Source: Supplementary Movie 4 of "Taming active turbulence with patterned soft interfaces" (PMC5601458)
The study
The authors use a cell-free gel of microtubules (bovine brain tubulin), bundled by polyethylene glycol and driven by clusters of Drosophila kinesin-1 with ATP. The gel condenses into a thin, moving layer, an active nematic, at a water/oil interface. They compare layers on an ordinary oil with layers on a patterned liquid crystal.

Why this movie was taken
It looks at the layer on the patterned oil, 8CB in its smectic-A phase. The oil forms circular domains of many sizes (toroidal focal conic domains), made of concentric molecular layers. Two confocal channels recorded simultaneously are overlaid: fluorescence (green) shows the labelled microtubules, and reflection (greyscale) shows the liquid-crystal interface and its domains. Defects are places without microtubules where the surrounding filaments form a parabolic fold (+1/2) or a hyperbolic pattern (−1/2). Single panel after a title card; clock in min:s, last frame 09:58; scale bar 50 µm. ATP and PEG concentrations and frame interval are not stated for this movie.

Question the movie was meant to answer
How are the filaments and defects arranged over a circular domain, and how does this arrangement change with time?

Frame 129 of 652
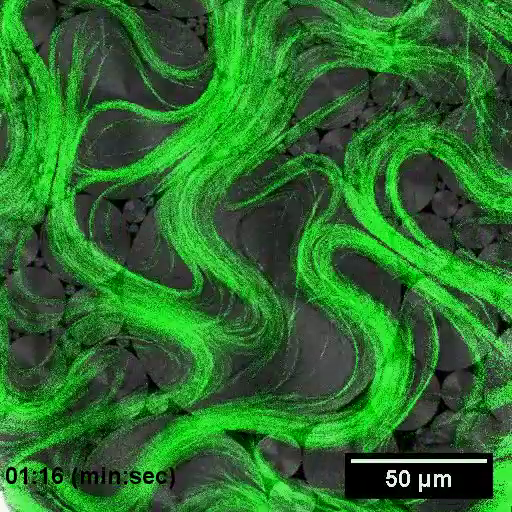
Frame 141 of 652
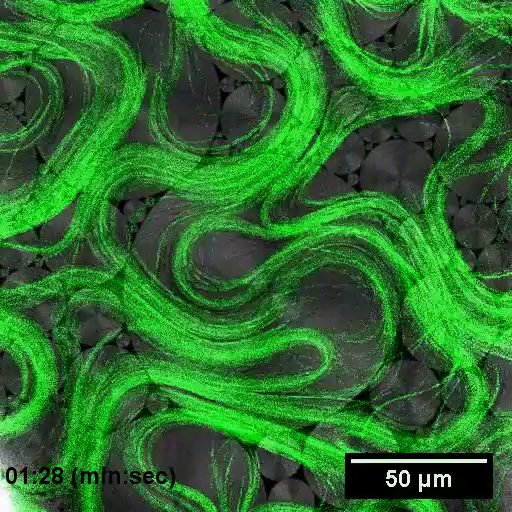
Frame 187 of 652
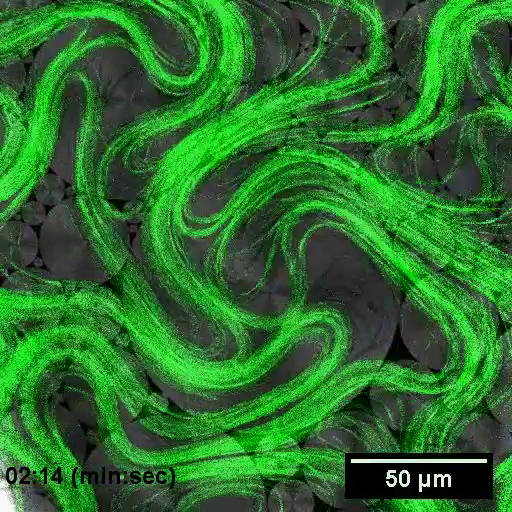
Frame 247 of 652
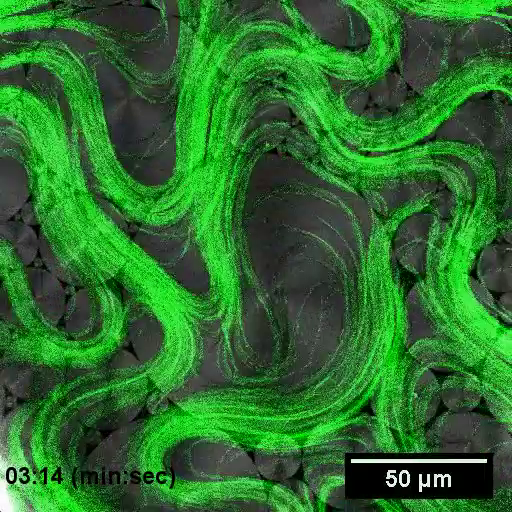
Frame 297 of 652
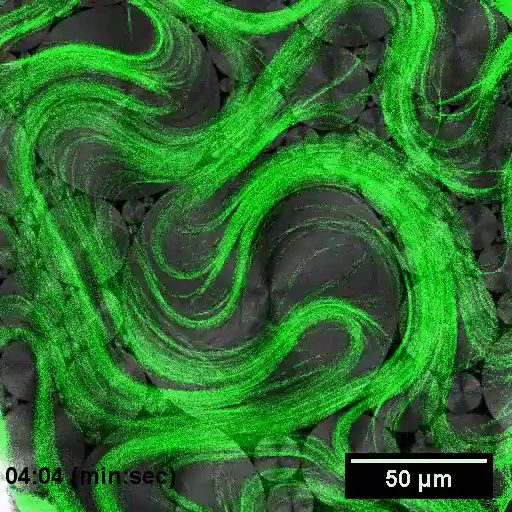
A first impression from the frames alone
New folds enter repeatedly at the same parts of the rim. Seen: hairpins invade from the right or upper right at 01:16, 03:28, 04:34, 05:00, 06:44 and 09:40, while a partner often runs right from the lower left. Filament-poor, often triangular gaps also recur over the cluster of small domains beyond the upper-right rim (02:32, 04:20, 05:38, 06:44). Inference: the substrate mosaic may act as a fixed template. Patches of small domains, which cannot guide a whole bend, could hold −1/2 gaps or help streams buckle, feeding the large vortex from preferred inlets. Chosen frames may exaggerate this repetition.

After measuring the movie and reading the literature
Patterned oil fixes streams, not fold inlets
On patterned oil the average filament directions repeat from minute to minute at 13 of 14 domain edges, but the largest swirl in this movie is the exception, and small-domain patches are not shown to be special entrances for folds or holding places for gaps.

The first reader suggested that folds invade the large swirl repeatedly at the same parts of its rim, beside patches of small domains, which might hold -1/2 gaps and act as inlets. The tests that count against fixed inlets come first.

At the large rim the average direction pattern is not stable over the movie: its two halves do not agree, and it is no stronger than chance once 150 s blocks are rotated at random (p=0.24). The upper-right and right sector is on average an outlet. -1/2 density outside large domains is unrelated to how fine the mosaic is, here and in Movie 2, which meets the reader's own refutation criterion. Fold entries are not linked to fineness over seven domains (p=0.24).

In the reader's favour, all six cited folds are real, and entries may not be uniform. Of 62 grouped entries, only 5 fall along the bottom (225-315 degrees), while 14 fall at lower right and 12 at lower left (chi-square p=0.019; p=0.067 in a narrower band). The upper right has 15 of 62 in its quarter, an equal share. A narrow inlet at 30-45 degrees, and a lower-left inlet that lasted only the first half, may be what caught the eye. Outside the upper-right rim, -1/2 defects are slightly dense in every quarter of the movie, but 16% of equal boxes are denser.

What stands is more general. On patterned oil the average filament direction repeats at 13 of 14 domains in three movies, and on 13 of 14 off-centre circles in Movie 2; on plain oil it does so on 0 of 9 circles at the longest blocks. This is a property of the whole lattice, not of rims, and it is the registry that the paper reports and shows as a time average in Fig. 2c. Figs 3 and 5 show defects crossing domain rims at many angles, without an angular analysis.

One small lead remains: filaments are slightly more radial where the outside mosaic is finer, with the same sign in seven of seven domains, but significance depends on the radii chosen (p 0.02-0.19). The nearest other result is a notch in a hard wall that pins a wall defect and a filament plume.

Seen: the standing map and its exception at the largest rim. Inferred: that minute-long patterns in the layer made selected stills look like fixed inlets. Untested: what sets the streams. Remelting the oil to redraw the mosaic under one layer, with many large domains, would test it.

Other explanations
1) Small-domain patches are inlets or hold -1/2 gaps (first reader). Against: -1/2 density is unrelated to local fineness outside large domains here (r=-0.08, p=0.52; class enrichment 0.999, p=0.99) and in Movie 2 (r=0.02, p=0.62); fold entries vs fineness pooled r=0.11, p=0.24, and r=-0.16 at the large domain. For: mild -1/2 excess in fine versus largest domains (1.12 vs 0.76, Movie 2; 1.22-1.35 vs 0.84 here), expected anyway because each swirl holds net charge +1. About 10%.
2) Finer outside mosaic lets filaments cross the rim. Same sign in 7 of 7 domains, but weak: r=0.18, p=0.035; with other radii, r 0.12-0.17, p=0.024-0.19, 4 of 12 choices below 0.05. Brightness r=-0.20, p=0.017, one choice of radii only. About 30%.
3) Frame selection: likely explains the upper-right part; does not explain the few entries at the bottom.
4) Drift, brightness or overlay artefacts: drift 1.7 um at most; direction measures do not use absolute brightness; corner and scale bar masked in density tests. Under 5%.

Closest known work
PMC5601458 (source, opened): registry of average flow with the lattice, which covers the main claim kept here. PMC9637202, Active boundary layers in confined active nematics (passages opened): rim kymographs; a notch in a hard wall attracts and, in small disks, pins a -1/2 wall defect with a steady filament plume. Same: rim feature fixing where material leaves. Differs: solid wall with one notch; here a soft permeable rim, and no -1/2 pinning found. PMC4742889 (abstract only): friction orders vortices and defects in simulation. Left as new: only the counts, the exception at the largest rim, and the weak fineness link. Searches covered openly licensed papers only.

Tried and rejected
My first 40 s block null made the large rim look fixed (p<0.002); withdrawn after longer blocks. The halves agree on the upper rim only (r=0.72 upper, -0.61 lower), a split chosen after seeing the data. Automatic circle detection failed; 45 domains listed by hand, checked against an independent fineness map (r=-0.73). Frame-to-frame tracking gave only 6-10 rim entries, so grouped events and flow were used. Outer domain size on the large rim alone: p=0.11 and 0.06.

